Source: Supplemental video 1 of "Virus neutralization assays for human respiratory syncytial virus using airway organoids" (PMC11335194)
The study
The authors grow human bronchial airway organoids "inside-out", so that the apical surface of the epithelium faces the medium (apical-out airway organoids), and test them as target cells for assays of antibodies that neutralize human respiratory syncytial virus.

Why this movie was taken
It is part of the basic description of the organoids after expansion and differentiation. Single cells were left to aggregate for 2-4 days, then differentiated for 7-14 days in suspension, without embedding matrix. The file has no descriptive caption; it is matched by its number and the text. It is a single transmitted-light view, with no fluorescent marker visible; the bright disc looks like a microscope field filmed through an eyepiece, and the dark surround is outside that field. The organoids are the rounded clumps. No virus or antibody treatment is mentioned for this movie. The exact culture day, frame interval, playback speed and scale are not given.

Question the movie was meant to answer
What do differentiated apical-out airway organoids look like, and how do they behave in the well over the recording?

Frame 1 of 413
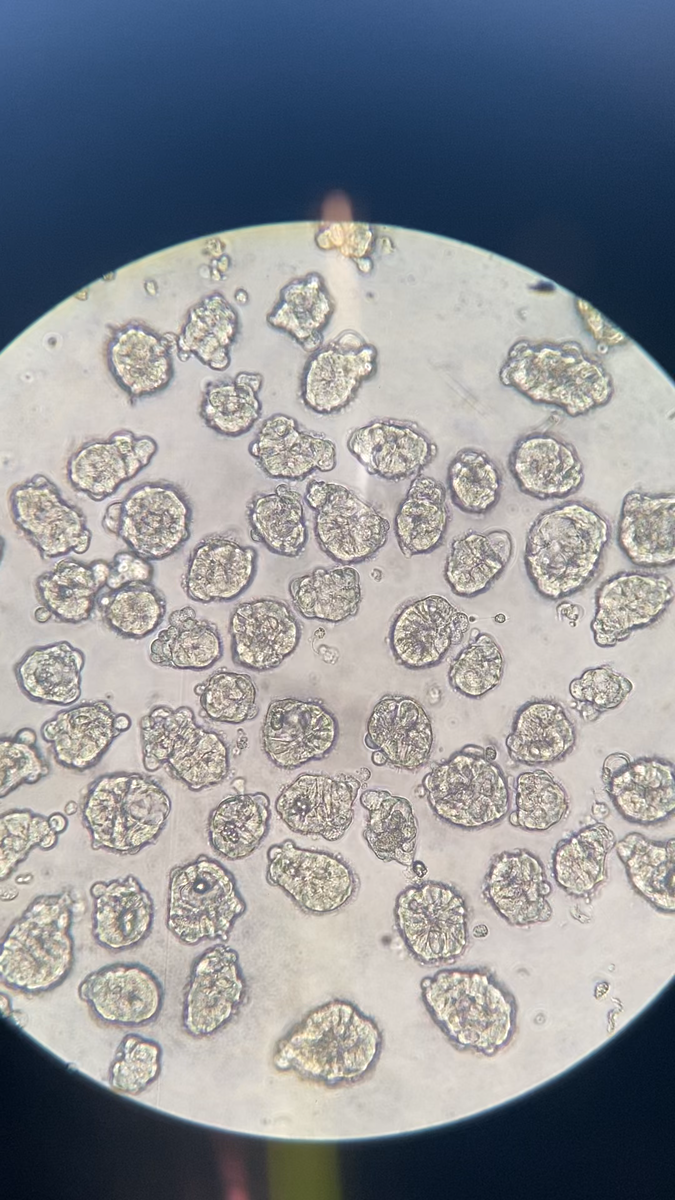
Each clump is a small ball of human bronchial epithelium, assembled from single cells and differentiated in suspension. Without a surrounding matrix to anchor their basal side outward, the cells tend to polarize the other way, with apical surfaces facing the medium and basal sides packed inward. In differentiated airway epithelium, basal cells give rise to ciliated cells, whose beating moves fluid, and to secretory cells, which release mucus. RSV infects mainly ciliated cells from the apical side, so this geometry lets virus and antibody reach their target without opening the organoid. No infection is described here; the recording asks what the organoids look like and whether they behave like working airway tissue.

The culture now holds dozens of separate, mostly compact organoids. In several, elongated wedge-shaped cells radiate from the centre to the rim, as expected of a polarized columnar epithelium, and most lack a large central lumen. Fine fuzz along some outer edges is probably cilia, though a still frame cannot show beating. Other organoids are lobed or irregular, and rounded cells or blebs protrude from their margins or lie loose nearby, probably extruded or poorly integrated cells. If outward cilia are active, unanchored organoids should rotate or drift.

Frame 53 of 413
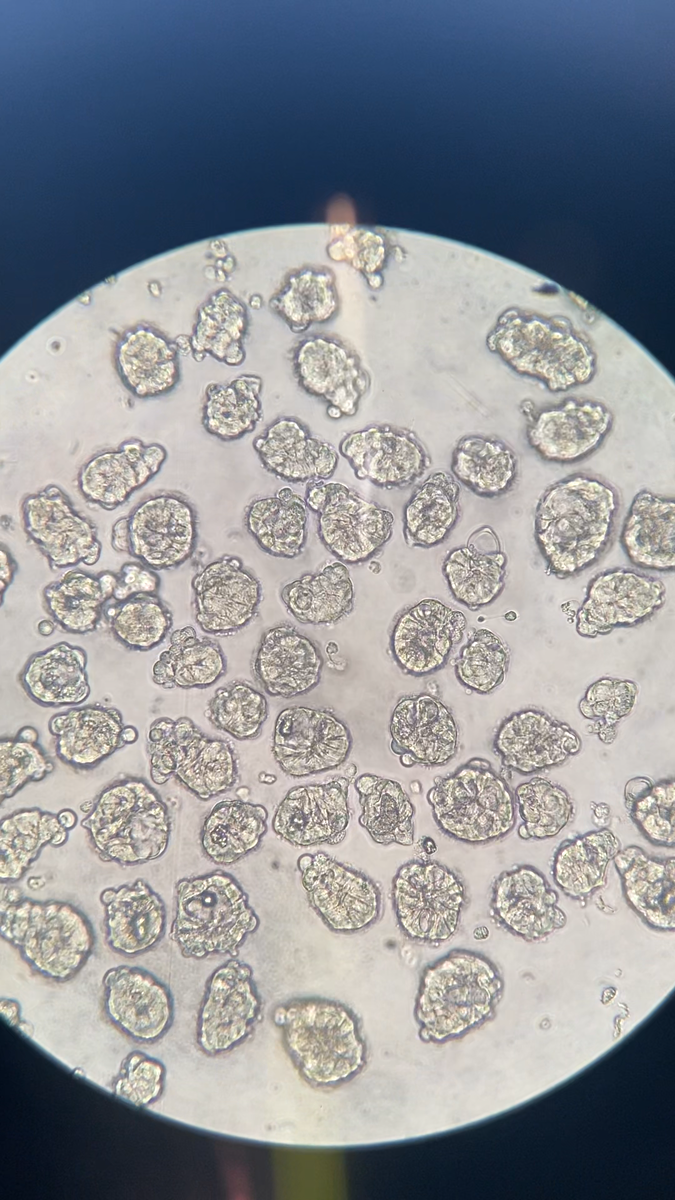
The organoids are now turning, the behaviour expected if active cilia face the medium. One large oval organoid near the lower right margin rotates steadily counterclockwise by roughly a quarter turn, carrying a small protruding cell round with it. Its lower neighbour across the gap turns clockwise by a smaller amount, as does an organoid near the top, whose protruding cell cluster swings from one end toward the other. Another organoid shifts toward the upper right margin while its neighbours largely hold position.

Such individual directions and speeds, with nearby loose debris almost still, argue against a simple bulk current or stage movement; a small shift shared by the whole field is probably camera motion. Cilia are not resolved, but beating is the likely motor: unequal thrust around an unanchored ball produces torque or drift. An organoid with a clear radial pattern barely turns, perhaps because its thrust is balanced, its ciliation sparse, or it touches the well floor.

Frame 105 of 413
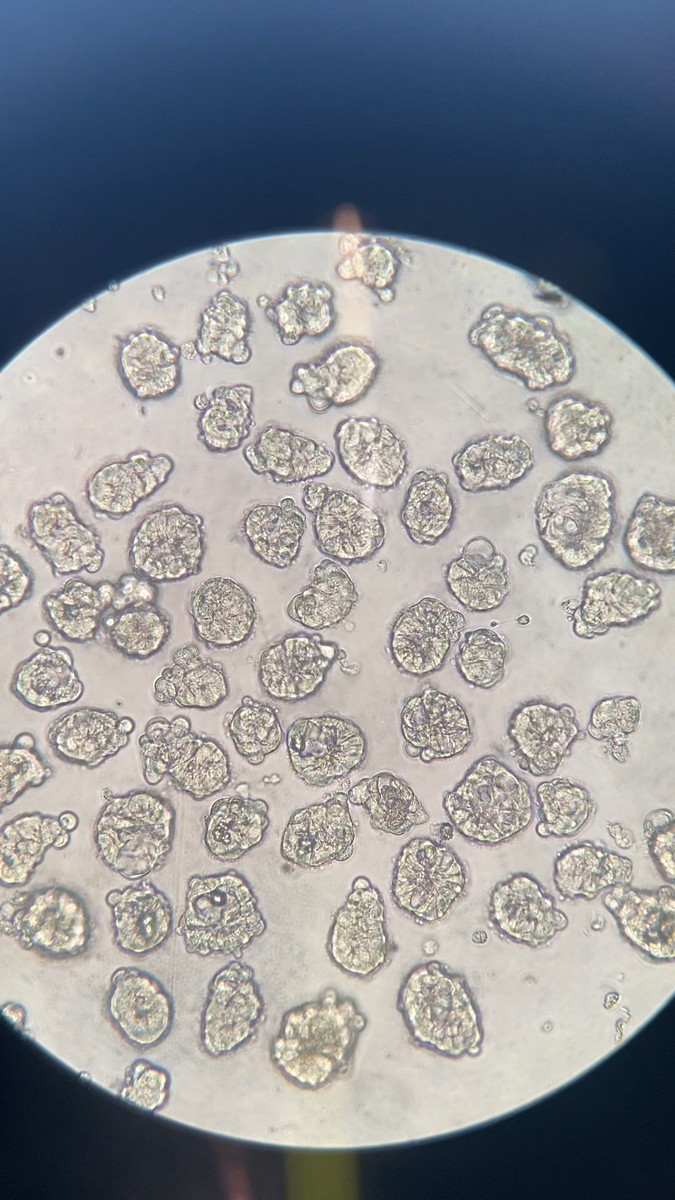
The organoids keep turning, each with its own handedness, so whatever drives them is sustained. The large oval one near the lower right margin continues counterclockwise, carrying its small protruding cell from its lower left to its lower right. The pear-shaped organoid across the gap swings clockwise until its budded end points up, and the one near the top turns clockwise about a quarter turn. The lowest large organoid carries its own bud clockwise from upper left to upper right, with more of the bud's cells coming into view. Debris by the margin stays put, which again favours local thrust, probably from cilia, over bulk flow.

Other organoids also roll out of the focal plane: an elongated one at the upper right now looks round. Such quick changes in outline most likely expose another face of the ball rather than reshape the epithelium. The radially patterned organoid turns clockwise by only about 20 degrees, so clear columnar organization alone does not predict net torque; ciliary coverage, the alignment of beating and contact with the floor could all matter.

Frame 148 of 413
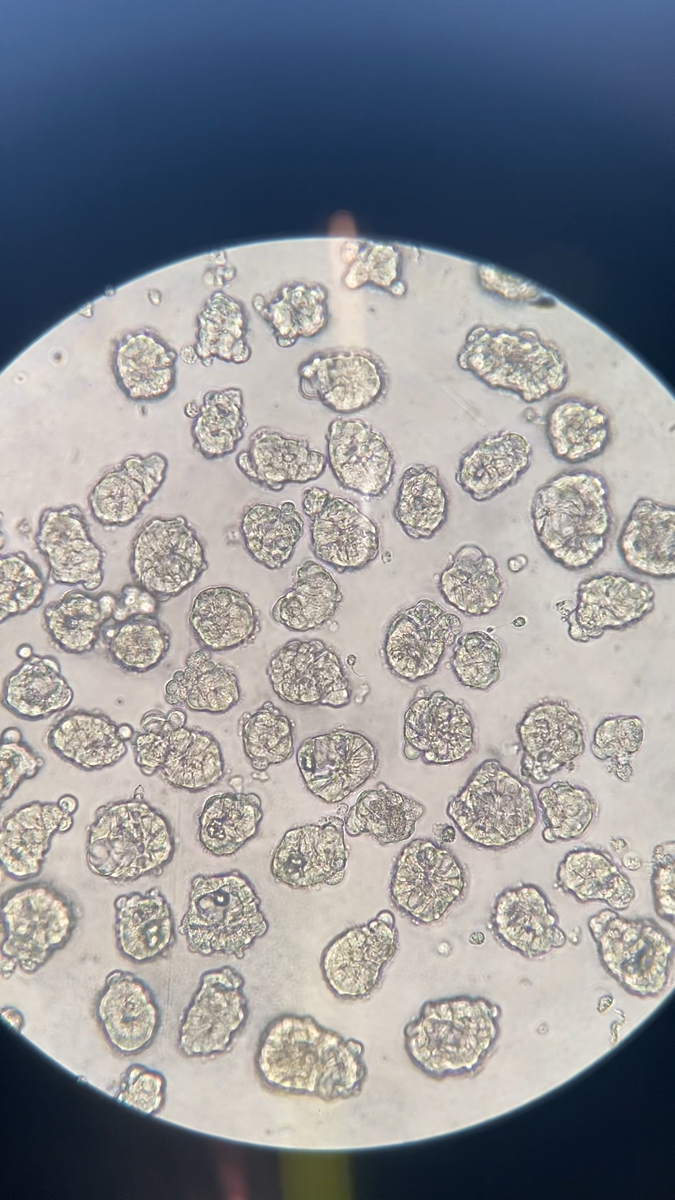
The organoids keep turning in the same directions as before, so each surface probably carries a stable, lopsided pattern of ciliary thrust. At this scale viscosity leaves almost no coasting, so sustained turning needs continuous force. The large oval organoid near the lower right margin turns steadily counterclockwise until its small protruding cell points to its upper right, while its pear-shaped neighbour tips its bud clockwise by a smaller angle.

Some organoids also travel. One enters past the debris at the upper right margin, and another slides down along the right margin, while nearby debris holds its place. The lowest large organoid rolls from a rounded view to a two-lobed one without sign of fusion or division.

A central organoid with a refractile inclusion has shown clear radial cells since the start, yet it turns by less than 10 degrees here. It is a second case of well-ordered columnar epithelium with little net torque, which fits balanced thrust, sparse cilia or contact with the floor equally well.

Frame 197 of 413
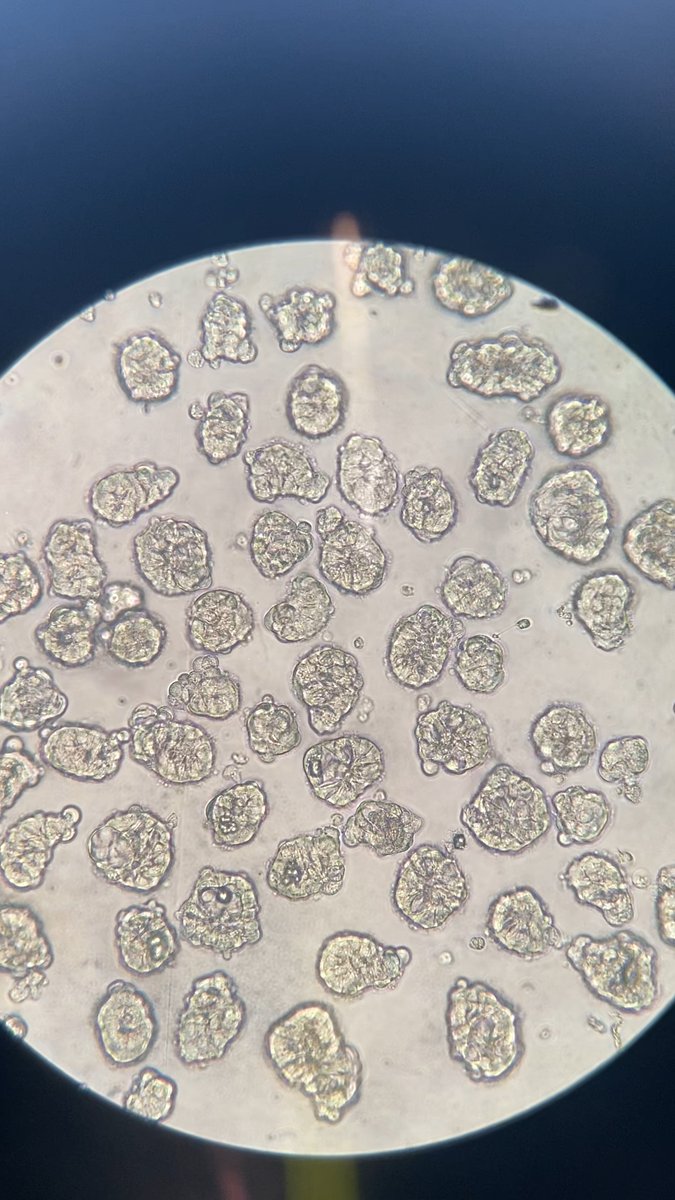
The same organoids have kept their individual handedness, so the pattern of thrust appears fixed to each ball's surface and persists as that surface reorients. Near the lower right margin, the large oval organoid turns further counterclockwise, bringing its protruding cell across the top to the upper left. Its pear-shaped neighbour swings clockwise until the bud points sideways, while the body reveals radiating columnar cells more clearly, so viewing angle partly decides whether polarity is visible.

The lowest large organoid and an elongated central one also swing clockwise, without visible remodelling. The organoid near the top turns, rolls and shifts: its long profile shortens as its cell cluster moves upward, more like an end-on view than contraction. Another now travels fully into the upper right of the field.

The organoid at the right margin reaches a loose fragment that had lain still. The fragment is displaced at the rim, tumbles, and goes on drifting once clear of it, while a curled strand nearby holds its place. Contact probably dislodged it, and local ciliary flow could have carried it on, a sign that any flow is confined to the organoid's surroundings.

Some closely apposed organoids turn little. Contact or mucus tethers may restrain them, but weak or balanced ciliary thrust would look the same.

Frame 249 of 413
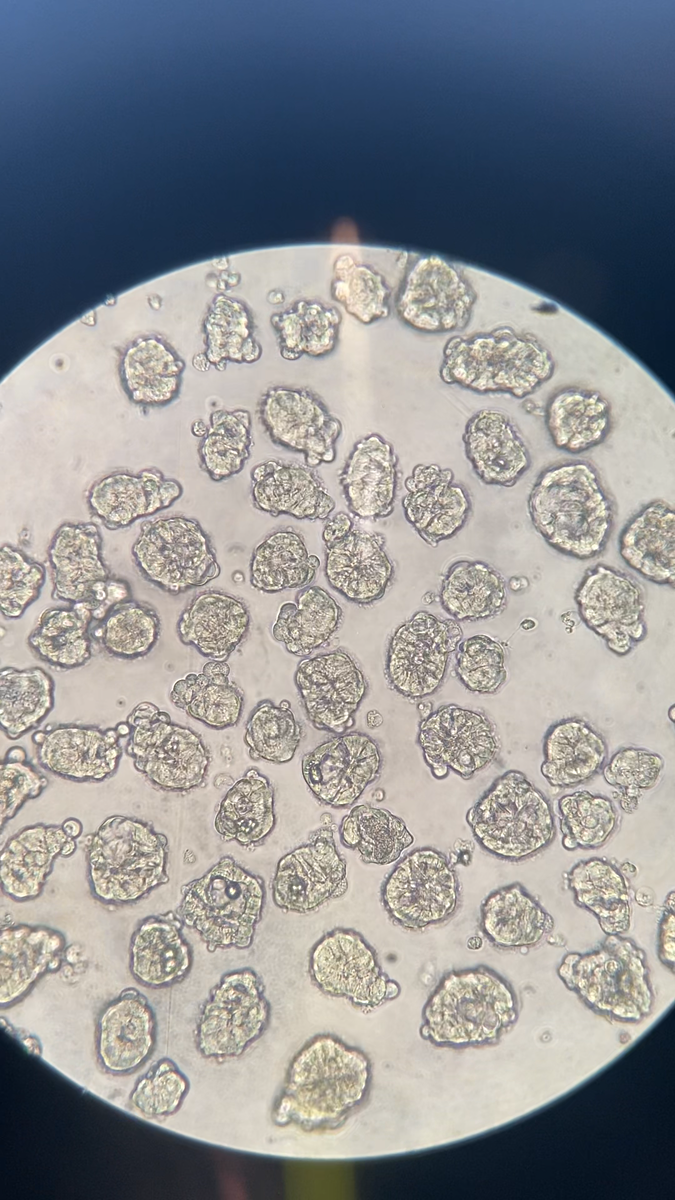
The organoids have kept turning in the same individual directions, and the large oval one near the lower right margin has now carried its protruding cell through about a full counterclockwise turn since early in the recording, here from upper left to lower left. Completing a revolution without stalling or reversing argues against a short tether and supports steady torque, probably from cilia beating in a fixed, asymmetric pattern on its outer face.

Its pear-shaped neighbour swings its bud further clockwise, more slowly. The lowest large organoid swings its smaller lobe clockwise to the lower left while that lobe foreshortens, so rolling best explains its rounder outline. The organoid near the top turns clockwise and regains its long profile, supporting the earlier end-on interpretation over contraction.

The organoid that entered at the upper right travels on until it lies close beside another, while debris behind it stays put. They show no sign of merging; ciliary flow or contact could couple their movement.

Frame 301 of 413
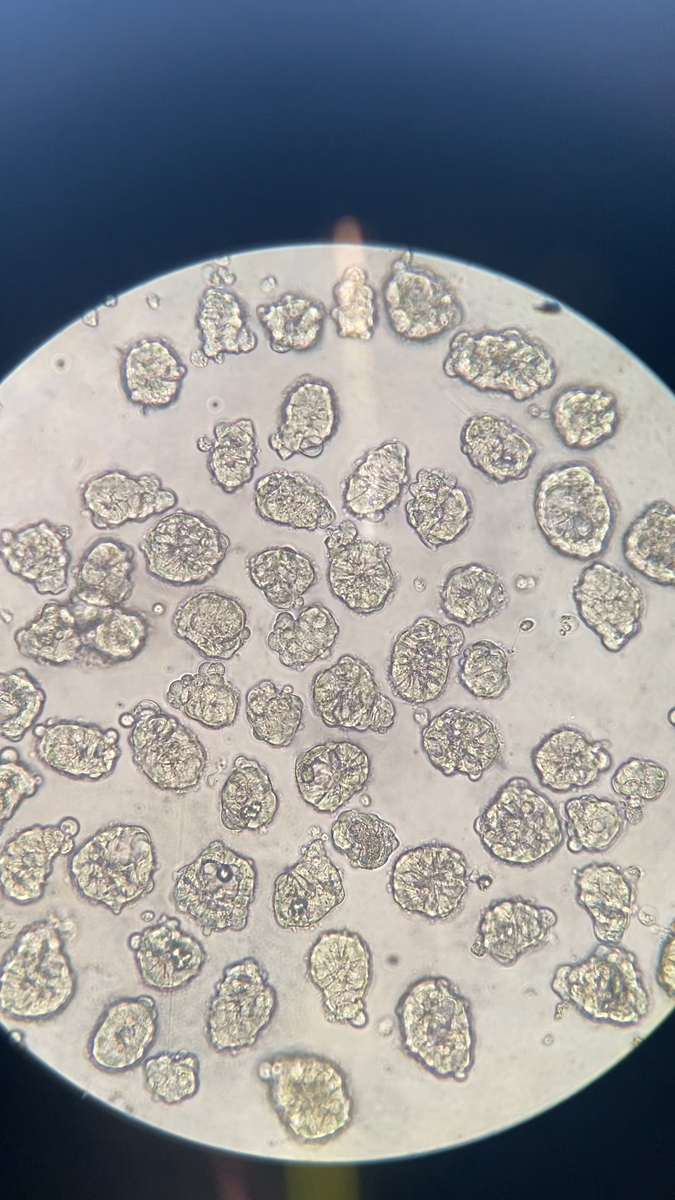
The organoids still turn, the ones followed keeping their own handedness, so the driving torque, probably from outward-facing cilia, has not run down. The large oval one near the lower right margin continues counterclockwise, carrying its protruding cell from lower left to lower right. Its pear-shaped neighbour brings its bud clockwise from lower right toward the bottom, while the lowest large organoid and the one near the top turn clockwise faster.

A radially patterned organoid above the oval one turns slowly clockwise, with a dark cell at its rim moving from upper right to right. Clear columnar order is therefore compatible with weak net torque, and slow organoids need not be stuck.

At the left, two organoids have been joined by a cluster of bright rounded cells since the first frame. A third now partly overlaps that cluster, and another moves in from the margin beside it. Shed cells or sticky mucus could hold the pair and converging ciliary flows could gather the others, but overlap in projection is not evidence of fusion. A central organoid rolls to expose rounded cells on its flank, more likely hidden before than newly shed.

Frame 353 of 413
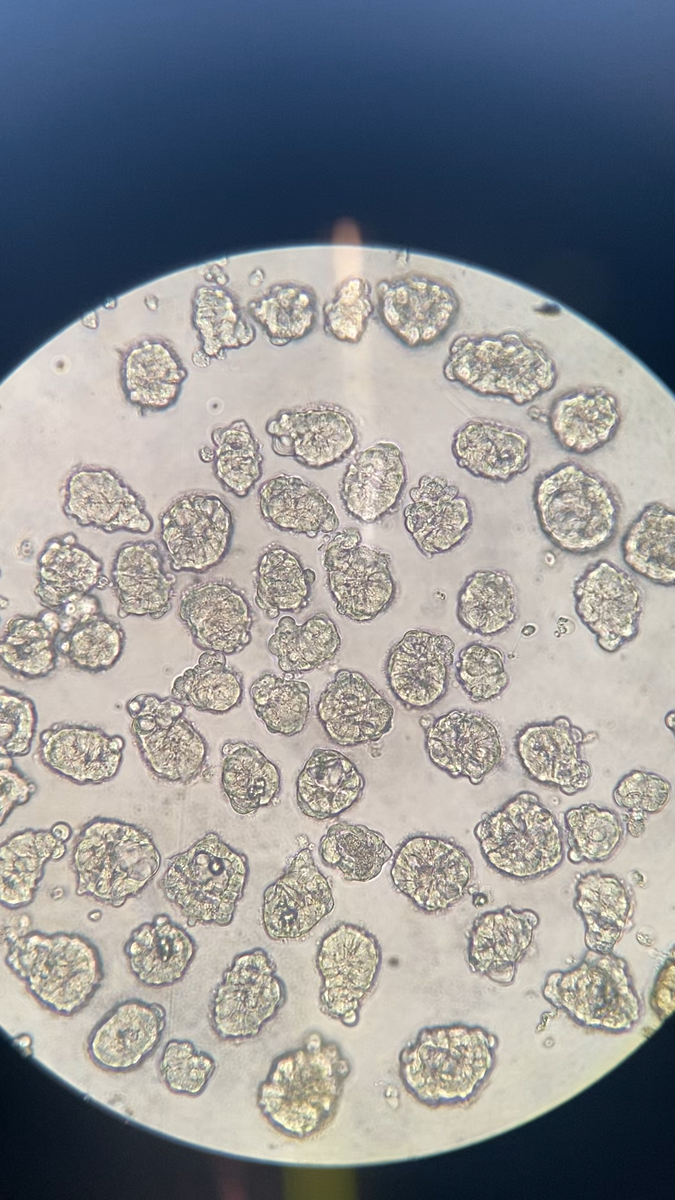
The fastest balls keep their handedness while slower ones change pace or even direction, so the torque, probably from outward-facing cilia, is not all that sets their motion. The large oval organoid near the lower right margin turns counterclockwise by almost another quarter turn, lifting its protruding cell from lower right to upper right, while its pear-shaped neighbour slows to less than half its previous rate with its bud pointing down. The organoid near the top swings its protruding cells clockwise from the bottom to the left. The central organoid with the refractile inclusion, which had crept about 30 degrees counterclockwise earlier, now turns back clockwise by a similar angle and rolls, so its radial pattern becomes less clear. Floor contact, a neighbour's flow, or a new face meeting the floor could each change its net torque.

At the left, the organoid that had overlapped the bright rounded cells slides off toward the centre, and the newcomer from the margin takes its place against them. The overlap was therefore not fusion. The original pair stays joined across the same bright cells and shifts as a unit, so those cells, or mucus among them, probably tether it, whereas the third organoid was held weakly or not at all.

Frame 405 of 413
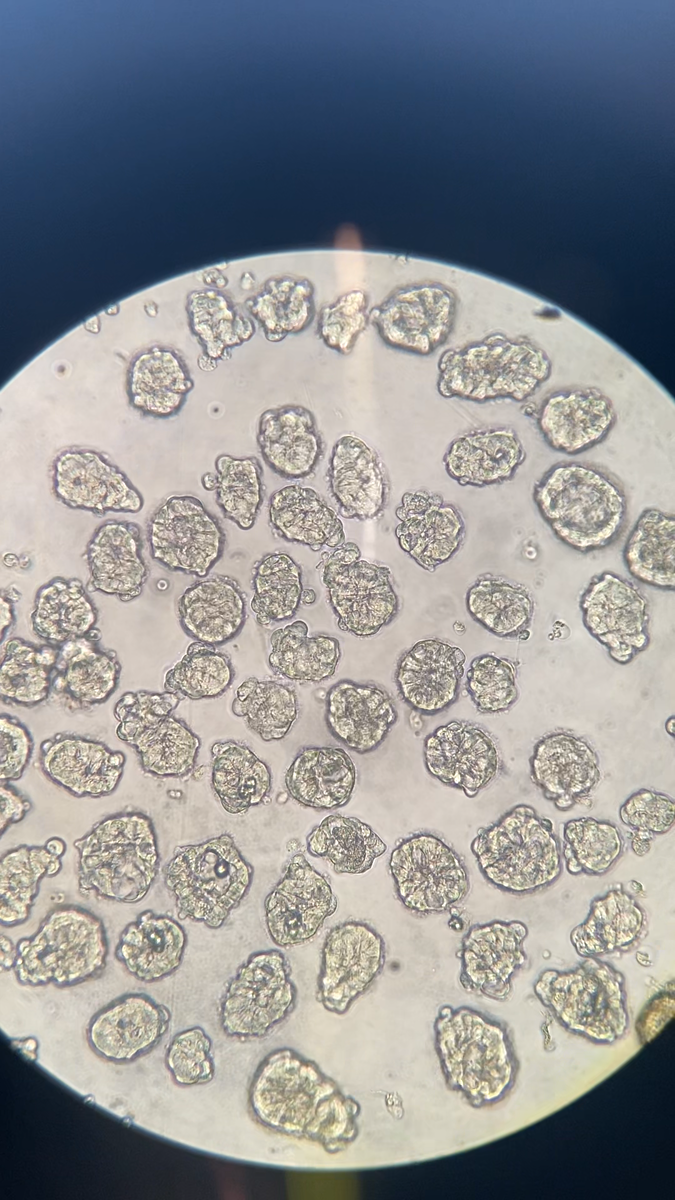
The organoids still rotate near the end of the recording, so their drive, probably outward-facing cilia, lasts throughout. The large oval one near the lower right margin carries its protruding cell counterclockwise from upper right to upper left, by about 100 degrees, slightly faster than before. It regains the orientation of about 208 frames ago, close to the time of its previous full turn, so its net torque is steady and shows no sign of fading.

Its pear-shaped neighbour still only creeps clockwise, by some 12 degrees, but rolls enough to carry the round cell at its tip out of profile, so it is slowed rather than rigidly anchored. The lowest large organoid swings its smaller lobe clockwise to the lower right as it rolls into focus, and another near the right margin becomes round as its bud turns out of view. The central organoid with the inclusion turns further clockwise, so its change of direction was not a brief wobble.

At the left, the joined pair and the newcomer against its bright rounded cells shift together, while the former neighbour stays away. Shed cells or mucus may now link all three, though shared flow could also move them.

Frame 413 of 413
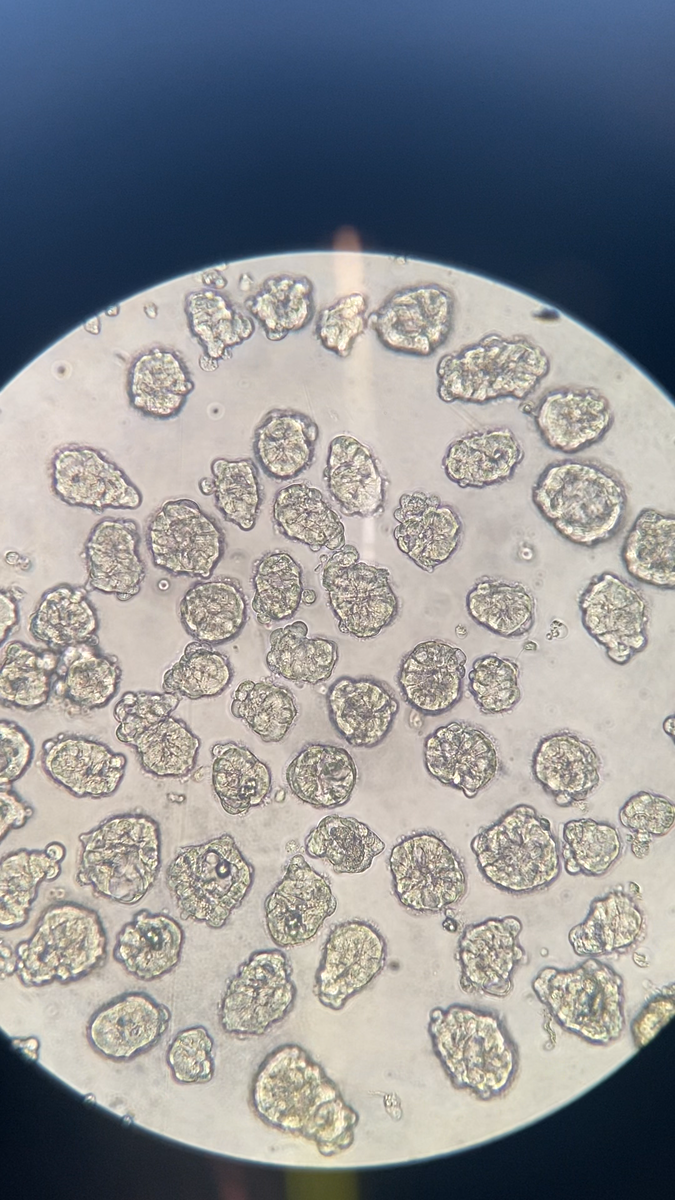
Over this last, very short stretch the organoids go on turning individually, so probable ciliary thrust persists to the end. The large oval organoid turns about another 13 degrees counterclockwise in eight frames, close to the rate it has held all along, and the lowest large one turns a few degrees clockwise. The pear-shaped organoid nudges its bud slightly further clockwise. Another, in the upper centre, rolls to a rounder profile, exposing radiating cells as its protruding cluster moves to one side.

At the left, the pair sharing bright rounded cells stays together while the upper organoid edges toward it, consistent with a sticky link or shared flow.

The movie therefore shows intact, motile epithelial balls, consistent with functional cilia facing the medium. It does not resolve ciliary beating, mucus or RSV susceptibility, which need closer imaging, markers or infection.

